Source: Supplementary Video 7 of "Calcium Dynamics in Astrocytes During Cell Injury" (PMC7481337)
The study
The authors kill single cultured mouse astrocytes with a femtosecond laser (photolysis) and follow calcium and behaviour in the undamaged astrocytes nearby.

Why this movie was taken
It is part of the long imaging of responding cells. Primary astrocytes from GFAP-Cre Salsa6f mice express GCaMP6f (green, brighter when calcium rises) fused to tdTomato (red, calcium-insensitive reference). Colour shows the green/red ratio, on a printed scale from 0.00 (blue) to 1.50 (red); in an intensity-modulated display, brightness follows fluorescence intensity. Single panel; widefield, 40x objective. The printed clock runs from 00:00:00 to 01:44:46 (h:min:s). The time of the laser shot on this clock, the position of the killed cell and the spatial scale are not stated.

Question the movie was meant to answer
How do the calcium signal and the shape of astrocytes near a laser-killed cell behave over time, and where in the cells?

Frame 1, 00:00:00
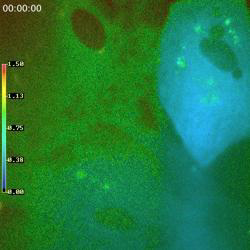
These are primary mouse astrocytes in a flat, confluent culture, expressing Salsa6f, a fusion of calcium-sensitive GCaMP6f with tdTomato. Because the two are made one-to-one, their ratio should follow calcium and be largely independent of how much reporter a cell makes or how thick it is. Astrocytes normally hold cytosolic calcium near 100 nM by pumping it out of the cell and into the ER. In other work, a dying cell releases ATP, which drives IP3-dependent calcium release in neighbours, while gap junctions can also pass signals between them. The experiment asks how undamaged neighbours respond to one killed cell, in calcium and in shape.

One strongly expressing astrocyte dominates, with a smooth, tapered border. Its cytosol sits at a uniform ratio of about 0.4, consistent with resting calcium and no wave in progress. Salsa6f is largely excluded from nuclei, so the dark lobed area is probably its nucleus, with small rounded bodies beside it. Clustered puncta around it have higher ratios; they could be local calcium, but autofluorescent lysosomes are as likely. The fainter neighbours, with oval nuclei, read higher, near 0.9, probably because background distorts the ratio of weak expressors. No dead cell is identifiable, and whether the shot has already happened cannot be told.

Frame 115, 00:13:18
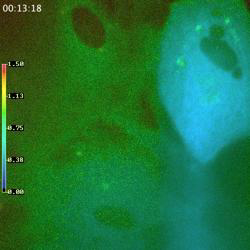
The culture is mostly at rest, but two brief local calcium rises interrupt it. At 08:24 the nuclear end of the large astrocyte rises from about 0.6 to 0.75 and the cytoplasm beside its nucleus from about 0.4 to 0.5, while its middle and tip stay near 0.37; all is back by 08:38. In that same sample, a round patch brightens and rises in ratio at the lower neighbour's margin facing the large astrocyte, and is gone by 08:52. Each lasts one 14 s sample. Local ER release could produce both, and their order might mean a signal passed between the cells, but one pair proves nothing; a test flash or passing debris could also make the round patch.

The faint cells darken in single samples at 02:20 and 03:44 without a change in the large cell's ratio, which suits display scaling rather than a wave.

The main puncta keep their places beside the nucleus for 13 min, which favours organelles such as lysosomes over calcium microdomains, which typically last seconds. Those below the nucleus fade, probably from bleaching or focus drift. The tapered border and nuclear outline hold, so adhesion and cytoskeleton appear stable.

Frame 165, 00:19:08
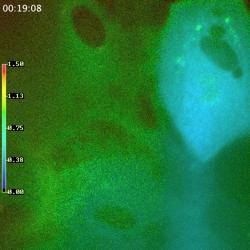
The lower neighbour may be starting a local calcium rise. By 19:08, the flank of its cytoplasm facing away from the large astrocyte has become brighter and moved to a higher ratio, roughly 0.9 to 1.0, while the cytoplasm around its nucleus changes much less. A GCaMP6f increase would raise both brightness and ratio, and the confined patch argues against a change in exposure. Local IP3-driven release from the ER or calcium entry at the margin could produce it. The patch is clear only in this last sample, and it could belong to a thin overlapping cell, so its duration and source remain open.

The large astrocyte does not join in. Its ratio creeps slightly upward across the whole cell, which could equally be tdTomato bleaching, and its border holds. Its brightest cluster beside the nucleus persists to 18:12, then dims. The lower neighbour's outer punctum is lost by about 15 min, probably by moving out of focus.

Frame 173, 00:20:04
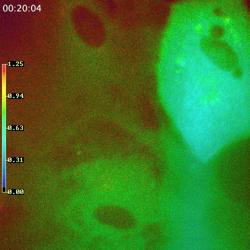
The large astrocyte fires a brief, cell-wide calcium transient before any sign of injury. At 19:50 its middle rises from about 0.46 to 0.85, the cytoplasm beside its nucleus from 0.62 to 0.84 and its tip from 0.47 to 0.73; by 20:04 every region is back. The faint neighbours do not rise with it, so this is one cell's event. Cultured astrocytes often fire spontaneously, and IP3-driven ER release ended by channel closure and pumping would explain a rise and fall within 28 s.

The lower neighbour's flank signal was equally brief: its outer flank has already lost the raised patch at 19:22, one sample after it appeared. It is not seen spreading into the large astrocyte, whose own transient comes 42 s later. A thin overlapping cell could still have been the source of the patch.

The whole-field colour shift at 19:22 is not a culture-wide calcium rise, because the printed scale drops from 1.50 to 1.25 in that sample. The large cell's border, nuclear outline and main puncta persist, so its shape and adhesion appear steady.

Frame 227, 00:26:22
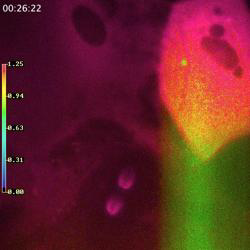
The laser has probably killed the lower neighbour between 25:54 and 26:08, and nearby astrocytes respond with a large calcium rise. Within that one step the lower cell loses its diffuse reporter and nuclear outline, leaving two compact bodies that first look like hollow rings and then fill in. A ruptured membrane would release soluble Salsa6f that quickly; the bodies are probably condensed remnants or blebs.

By 26:08 the large astrocyte has jumped from about 0.5–0.65 to roughly 1.1 at its tip and 1.2 or more elsewhere, with its nuclear end at the 1.25 limit; the tip is already slipping back by 26:22. The faint neighbours rise too, less reliably. ATP from the dead cell driving IP3-dependent ER release is the likely cause; in touched astrocyte cultures, blocking gap junctions or ATP signalling shrinks such waves [PMC5640625]. The whole cell is already high when first sampled, so wave direction is unknown.

Before this, at 23:34, the lower neighbour's outer flank rose for one sample to about 1.1, stronger than at 19:08, without the cytoplasm around its nucleus following. Both were probably spontaneous, in a flank or overlapping cell.

One punctum stays near 0.8, now below the cytosol, favouring a calcium-insensitive organelle. The large cell keeps its border.

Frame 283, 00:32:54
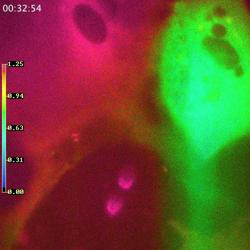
The large astrocyte clears most of its injury-evoked calcium within about 42 s of the first elevated sample, and the upper neighbour then starts to fire repeated spikes. The large cell is still raised at 26:36, falls to about 0.72–0.82 by 26:50, then creeps toward 0.65. SERCA and plasma membrane pumps probably did most of this once release ended; the slow tail could reflect lingering ATP or residual entry. Puncta near its nucleus again read above the cytosol, as expected of calcium-insensitive organelles.

The upper neighbour stays at or above the 1.25 limit until about 28 min and eases to about 1.15 by 30:20. It then spikes at 30:48, 31:16, 31:44 and 32:54, falling back between these samples, so this is a train of separate transients. At 32:12 only the territory on its far side rises. The large cell does not follow. Renewed ER release, perhaps driven by extracellular ATP, is plausible.

Small reporter-free pits have begun to appear in the large cell's flank facing the upper neighbour. They could be newly formed vesicles taking up fluid or membrane; swollen organelles would look the same.

The dead cell's remnants stay put, and its footprint remains open.

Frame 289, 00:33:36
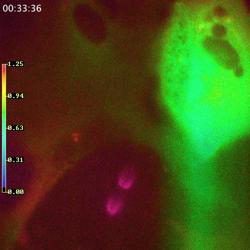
The faint neighbours keep firing brief, separate calcium transients. Around the upper neighbour's nucleus, the ratio falls from at least 1.25 to about 1.1 within 14 s. By 33:22, a different strip, between that nucleus and the large astrocyte, reaches about 1.2 or more while the perinuclear cytoplasm stays low; by 33:36 the strip has fallen too. Both falls come with a loss of brightness, as expected when GCaMP6f releases calcium. The strip may belong to a thin overlapping cell or to a separate domain of the same cell, and no travelling front is resolved. Repeated IP3-driven ER release and pump-driven clearance, perhaps sustained by residual ATP, probably underlie this.

The large astrocyte does not spike with them; its ratio stays near 0.6–0.7, perhaps slightly higher at its centre. Its border holds, and the dead cell's footprint remains unfilled.

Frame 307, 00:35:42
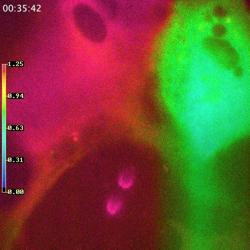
The faint neighbours still spike as separate territories, and the large astrocyte now fires a local rise of its own. At 34:04 the strip between the upper neighbour's nucleus and the large astrocyte again nears or exceeds the 1.25 limit, 42 s after its previous spike, and is back within 14 s. Its sharp edge leaves the opposite perinuclear cytoplasm low, which makes a separate, overlapping cell more likely than a domain of the same cell.

At 34:46 the large cell's flank facing away from the upper neighbour rises from about 0.66 to 0.82 and its middle to 0.77, with its nuclear end unchanged; it is gone by 35:00. The neighbours are quiet then, so this is either local ER release in the large cell or a neighbour overlapping that flank. At 35:42 the upper neighbour rises around its nucleus and through its broad cytoplasm. Such abrupt rises suit regenerative IP3-receptor release, with pumps clearing calcium between spikes.

Between events the large cell's interior settles near 0.6. Its raised rim during neighbour spikes is probably overlapping neighbour signal. Reporter-free pits persist along that flank. Its border holds, and the dead cell's footprint remains open.

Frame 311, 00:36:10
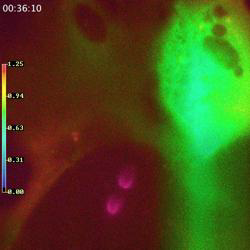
The upper neighbour has ended its spike, and calcium rises again in the large astrocyte from the opposite side. The neighbour's broad cytoplasm drops from at least 1.25 to about 1.1 by 35:56 and stays there at 36:10, so release stopped and clearance was nearly complete within 14 s. The large cell's raised rim vanishes with that spike, supporting overlapping neighbour signal as its source.

By 36:10 the large cell's flank facing away from the upper neighbour reaches about 0.8–0.9 at its edge, while the side nearest that neighbour and the tip stay near 0.6–0.7. This is the flank that rose 84 s earlier, at 34:46, so an excitable release site or a recurring input from a cell out of view is plausible. A spiking cell overlapping that flank would give the same picture, and single samples cannot separate them.

The large cell keeps its border, and the dead cell's footprint remains open.

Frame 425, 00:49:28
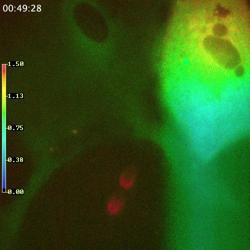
The large astrocyte has become a repeated spiker, and its latest transient travels from the cell body into its nuclear end. The flank signal is gone by 36:24. Cell-wide rises follow at 37:20, 39:12 to 39:26, 42:14, 44:20, 45:58 and 49:14. The nuclear end reaches about 1.15 at 39:12, 1.27 at 42:14 and 1.34 at 44:20, and the tip about 0.8–0.9 from 42:14 on. At 44:34 only the nuclear end is still raised. At 49:14 the middle (1.1) and tip (0.93) are high while the nuclear end stays near 0.9; at 49:28 the nuclear end has risen to about 1.0–1.2 and the tip has fallen to 0.6. IP3-receptor release advancing through the cytoplasm would give this order.

The neighbours also fire. At 45:58 the upper neighbour, the strip and the large cell are high together, while at 42:00 a far territory fires 14 s before the large cell. Shared ATP or gap-junction signalling could align them, but other spikes do not coincide.

Reporter-free pits along the flank facing the upper neighbour are clearest around 37 to 40 min and then fade, while dark bodies gather beyond the nucleus. Endocytic vesicles fit, though no uptake marker is present. The border holds, and the dead cell's footprint remains open.

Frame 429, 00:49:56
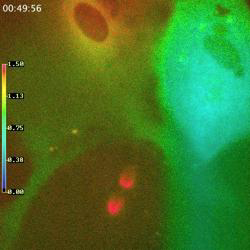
The large astrocyte has ended its calcium rise, and the upper neighbour has begun one. By 49:42 the large cell's perinuclear cytoplasm is back near 0.7 and its nuclear end near its resting 0.86, so release stopped and pumps cleared most of the load within 14 s. The tip had peaked and recovered before the nuclear end did, so the signal swept out through the nuclear end instead of dying before the tip. Puncta again read above the cytosol, the reversal expected of calcium-insensitive organelles.

The upper neighbour is still low at 49:42, then rises around its nucleus by 49:56, with a smaller rise toward the dead cell's footprint. This suggests perinuclear ER release. ATP or gap-junction signalling from the large cell could have triggered it, but this neighbour has spiked alone before, so one sequence does not establish transfer. The large cell's raised rim beside it may include overlapping neighbour signal.

The large cell's border holds, and the dead cell's footprint remains open.

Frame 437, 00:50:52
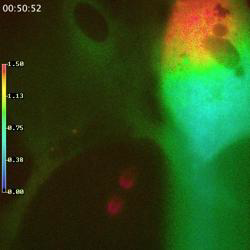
The large astrocyte fires another calcium transient, this time confined to its nuclear end when sampled. It is at rest at 50:38. By 50:52 its nuclear end reaches about 1.3–1.5, falling over a narrow band beside the nucleus to about 0.6–0.7 in the body and tip. Such a steep boundary is hard to explain by diffusion alone; IP3-receptor release, with calcium triggering further release, could produce it. The 49:14 rise began in the body and moved to this end, so the sites that start a transient, or the inputs that trigger it, appear to vary. One sample cannot show whether this one advances, stalls or is already receding. One punctum again reads below the cytosol.

The upper neighbour had finished its spike by 50:10. It could have helped trigger this one, but the timing fits independent firing too. A raised flank persists in the large cell after that fall, so the neighbour's spike does not explain all of its rim.

The dimmer surroundings probably reflect display scaling. The large cell's border holds, and the dead cell's footprint remains open.

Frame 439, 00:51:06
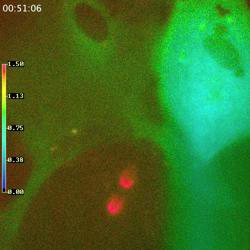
The large astrocyte has ended this transient, clearing most of the released calcium within 14 s. Its nuclear end drops from about 1.3–1.5 to its resting 0.8–0.9, and the steep boundary beside the nucleus is gone, while the body and tip stay near 0.6–0.65. Neither the sample before nor the one after catches the tip high, so the wave probably stayed at the nuclear end, although a fast front could have crossed between samples. Earlier transients did reach the tip, so how far the signal spreads varies from spike to spike. Rapid recovery suits IP3-receptor closure followed by SERCA and plasma membrane pumping.

Puncta near the nucleus again read above the cytosol, as after the previous spike. The rim facing the upper neighbour stays near 0.9–1.0 while that neighbour is quiet, so steady overlap or background at this thin margin is more likely than calcium release.

The faint neighbours and the dead cell's remnants brighten together, supporting display scaling. The large cell's border holds, and the footprint remains open.

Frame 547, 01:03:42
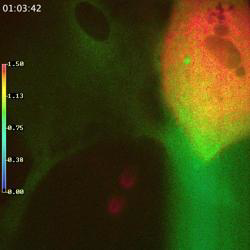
The large astrocyte fires again after a long pause, and this rise fills the whole cell. Its only other transient in this stretch, at 52:44, is confined to the nuclear end (about 1.1, tip near its resting ratio) by a steep boundary beside the nucleus, as at 50:52. It then stays quiet for 11 min. By 01:03:42 the nuclear end reads about 1.4, the middle 1.3 and the tip 0.95, resembling the earlier cell-wide spikes. Meanwhile its resting middle creeps from about 0.56 to 0.73, more than the neighbours' drift, so calcium may be slowly failing to return to its old level, though bleaching contributes.

The faint neighbours fire mostly without it. The upper neighbour is high at 53:40, 55:18, 59:44, 01:00:40 and 01:01:36; at 57:24 and 01:02:32 only the territory beside it rises. Both fire at 01:03:28, 14 s before the large cell, so ATP or gap-junction signalling might have triggered it, although most of their spikes drew no response.

Dark, reporter-free bodies multiply beyond the large cell's nucleus, perhaps endocytic vesicles collecting there. Its border holds, and the dead cell's footprint stays open 37 minutes after the loss.

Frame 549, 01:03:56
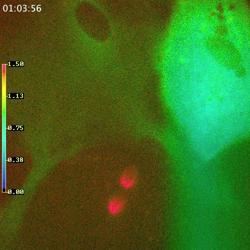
The large astrocyte has ended this cell-wide spike, clearing calcium along its whole length within 14 s. Its nuclear end falls from about 1.4 to 0.9, its middle from about 1.3 to 0.7, and its tip from about 0.95 to 0.75. The tip's return to its resting value confirms that this transient did extend there. All regions fall in the same step, so unlike the 49:14 rise, no order of travel is resolved. IP3-receptor closure with pumping by SERCA and the plasma membrane probably ends the spike throughout the cell; the nuclear end is simply back at its higher resting ratio.

The previously lagging punctum now nearly matches the cytosol, again fitting a calcium-insensitive organelle.

The faint neighbours have also finished the spike of 01:03:28; they and the dead cell's remnants brighten together, as display scaling would produce. The large cell's border holds, and the dead cell's footprint remains open.

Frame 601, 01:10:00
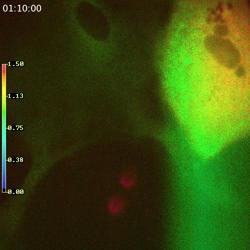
The large astrocyte and the upper neighbour have entered fast, alternating calcium oscillations. The upper neighbour spikes at 01:04:24, 01:05:20, 01:06:02, 01:06:44, 01:07:26, 01:08:36 and 01:09:46, often 42 to 56 s apart. The large cell's rises grow from small swells near 01:05 to 0.88 in its middle at 01:07:12, 0.94 at 01:07:40, 1.05 at 01:08:22, and again at 01:08:50, 01:09:32 and 01:10:00, falling back to about 0.75–0.8 between them. From 01:07:12 each of its clear peaks is followed one sample later by a rise in the upper neighbour or the territory between them. Such strict alternation suggests coupling through ATP or gap junctions, or one shared drive; at 14 s sampling the true rhythm could be faster.

The large cell's flank facing away from the upper neighbour rises most, and its tip joins at about 0.85–0.95. More frequent spikes fit rising IP3 or ER refilling by calcium entry. At 01:07:54 and 01:09:04 the territory between the cells rises while cytoplasm close to the upper neighbour's nucleus lags, supporting a separate overlapping cell.

Dark bodies remain clustered beyond the large cell's nucleus. Borders hold, and the footprint remains unfilled.

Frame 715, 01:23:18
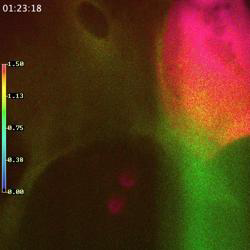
The alternating oscillations merge into a lasting calcium elevation, and the large astrocyte then loses control of its calcium. The two cells keep alternating every 28 s at first: the large cell peaks at 01:10:00, 01:10:28 and 01:10:56, and the upper neighbour at 01:10:14, 01:10:42 and 01:11:10. The large cell's troughs climb from about 0.77 to 0.95, and by about 01:13 its swings are nearly gone. The upper neighbour stops spiking by 01:14:40 and settles near 1.2–1.3, up from about 1.05 between spikes, while its brightness above the empty footprint holds. Release or entry that outpaces pumping in both cells, perhaps from a shared cause, would explain the timing, although the faint cell's absolute ratio is unreliable.

Only the large cell climbs on steeply: by 01:23:18 its nuclear end exceeds the 1.50 limit and its middle reads about 1.4. Continued entry or failing SERCA and plasma membrane pumps could explain it.

From about 01:18 the tapered tip thins, and the body pulls away from the flank facing the upper neighbour, leaving a thin rim. The nuclear outline blurs, as expected if the cell rounds up and thickens. Calcium-activated actomyosin contraction is plausible, as is delayed injury or phototoxicity; the retained reporter argues against gross rupture. The dead cell's footprint remains open.

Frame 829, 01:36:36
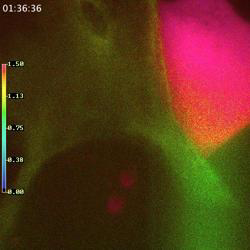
The large astrocyte is now in a sustained, probably damaging calcium overload, and its body is contracting into a compact, thick wedge. Its nuclear end stays above the 1.50 limit, and the tip climbs to about 1.3 by 01:28. No recovery interrupts this, unlike the earlier spikes that cleared within 14 s; persistent calcium entry or failing pumps remain plausible.

The dark nuclear area fades through 01:30 and is gone by about 01:32. Thickened cytoplasm could mask it, but reporter could also be entering the nucleus, as happens in some stressed, calcium-loaded cells. The far margin pulls in and the lower flank straightens into a sharp edge, suggesting actomyosin tension. At the nuclear end the body instead advances past its former border toward the upper neighbour, so the cell is reshaping, not retracting evenly. The retained reporter still argues against gross rupture.

The upper neighbour no longer spikes; it stays on the raised plateau near 1.3 reached at about 01:14, keeping its nucleus and shape. It is therefore not fully spared, but nothing in it resembles the large cell's climb past the scale and contraction. The dead cell's footprint remains open.

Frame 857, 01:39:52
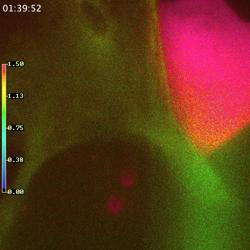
The large astrocyte remains locked in calcium overload, and its contraction has slowed to a creep. The nuclear end exceeds the 1.50 limit at every sample and the tip stays near 1.3–1.4, so entry or release still outpaces removal. Because the display is saturated, and GCaMP6f itself may be, any further rise would be hidden. The far margin and tip draw in only slightly, suggesting that actomyosin tension is now nearly balanced by remaining adhesions. The nucleus still cannot be distinguished, while the retained reporter continues to argue against gross rupture.

The overload does not visibly spread. Across the sharp border at the tip, the adjoining cytoplasm reads only about 1.0, part of a slow drift that could be bleaching, and the upper neighbour holds its plateau without a spike. Buffering and pumping in the neighbours could contain any leak; in other cells, high calcium also closes gap junctions, but coupling is not measured here. The dead cell's footprint remains open.

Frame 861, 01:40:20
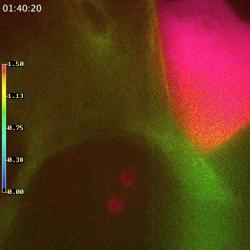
The large astrocyte stays in calcium overload, with no recovery or new rupture over these 28 s. It dims at 01:40:06, most at its nuclear end, but this end still reads above the 1.50 limit and the tip near 1.3–1.4, and its brightness is back by 01:40:20. Pump-driven clearance should have lowered the ratio, and reporter escaping through a torn membrane should not return within 14 s. The dead cell's remnants, which have no living calcium control, dim and recover with it, so a brief focus or display change is the likelier cause.

The cell's tip and straight lower flank hold their positions, so contraction is too slow to detect here, as expected if actomyosin tension and adhesion are nearly balanced. The upper neighbour shows no spike and the cytoplasm beyond the tip stays near 1.0, so the overload remains confined to one cell. The dead cell's footprint remains open.

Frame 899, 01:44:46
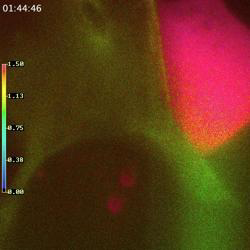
The large astrocyte ends the movie still in calcium overload, while its nuclear end grows dimmer and its far margin draws in slightly. This end stays at or above the 1.50 limit, perhaps marginally lower, and the tip remains near 1.3–1.4, so clearance has not restored calcium control. Unlike the brief dip at 01:40:06, this dimming builds over minutes as the neighbours brighten slightly. Slow reporter loss, thinning or partial calcium removal could cause it, as could focus drift; saturation prevents a choice. The tip and lower flank hold, suggesting that adhesions still resist tension there. Whether the cell is dying remains unresolved.

The upper neighbour shows no clear spike or matching overload. The dead cell's remnants stay in place and its footprint remains open 78 minutes after the loss, so neighbouring astrocytes signalled repeatedly without visibly filling it. A faint particle shifts along the footprint's edge; transported vesicle and drifting debris are both possible.

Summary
Astrocytes keep resting calcium low with pumps, and a dying neighbour can trigger release through ATP, IP3 receptors and gap junctions. The large astrocyte rested near 0.4–0.5, with a spontaneous cell-wide transient at 19:50; the lower neighbour's flank rose at 19:08 and 23:34. Between 25:54 and 26:08 the lower neighbour lost its diffuse reporter, probably because the laser killed it, and the large cell jumped to about 1.1–1.25 or more. It fell to about 0.75 by 26:50. Faint neighbours then spiked as separate territories from 30:48. The large cell spiked repeatedly from 37 to 53 min and at 01:03:42, usually clearing within 14 to 28 s. Reporter-free bodies formed along its flank after the kill and gathered beyond its nucleus. From about 01:06 to 01:13 it alternated with the upper neighbour, then both stayed raised. The large cell alone climbed past the 1.50 limit by 01:23:18, contracted and lost its nuclear outline by about 01:32. Its fate is unknown.

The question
The movie answers partly. Calcium near the killed cell rises by 26:08, recurs as brief spikes, speeds up into alternating oscillations and ends as a plateau in the upper neighbour and overload in the large cell. Spikes may fill the large cell (42:14, 44:20, 01:03:42), stay at its nuclear end (50:52, 52:44) or move from body to nuclear end (49:14 to 49:28). Its border holds until about 01:18, then it contracts into a wedge. The footprint stays open. The dark bodies match the paper's legend on endocytic vesicles in responding cells, but no uptake marker proves endocytosis. The kill is inferred, there is no uninjured control, and phototoxicity could explain the late changes. Samples 14 s apart, changing scales, saturation and background limit wave tracking and absolute values.

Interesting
First, spiking turns into lasting elevation about 48 min after the loss. The upper neighbour stops spiking and stays raised while the large cell goes on into overload. A shared cause with different tolerance could explain this. The sequence is clear; the faint cell's level and the cause are not. Test with unshot, equally illuminated controls, calcium-free medium, a viability dye and mitochondrial potential.

Second, the large cell and upper neighbour alternate for several minutes, one peaking a sample after the other. Coupling by ATP or gap junctions, or a common drive, could do this. The alternation is clear; the true period may be shorter than 28 s. Test with faster imaging, apyrase or P2Y blockers, and gap-junction blockers.

Third, reporter-free bodies appear along the large cell's flank after the kill, are clearest at 37 to 40 min, and later crowd beyond the nucleus. Calcium-driven endocytosis or organelle swelling could make them. Their appearance is fairly secure, their identity open. Test with a fluid-phase dextran, a membrane dye and endosome markers.

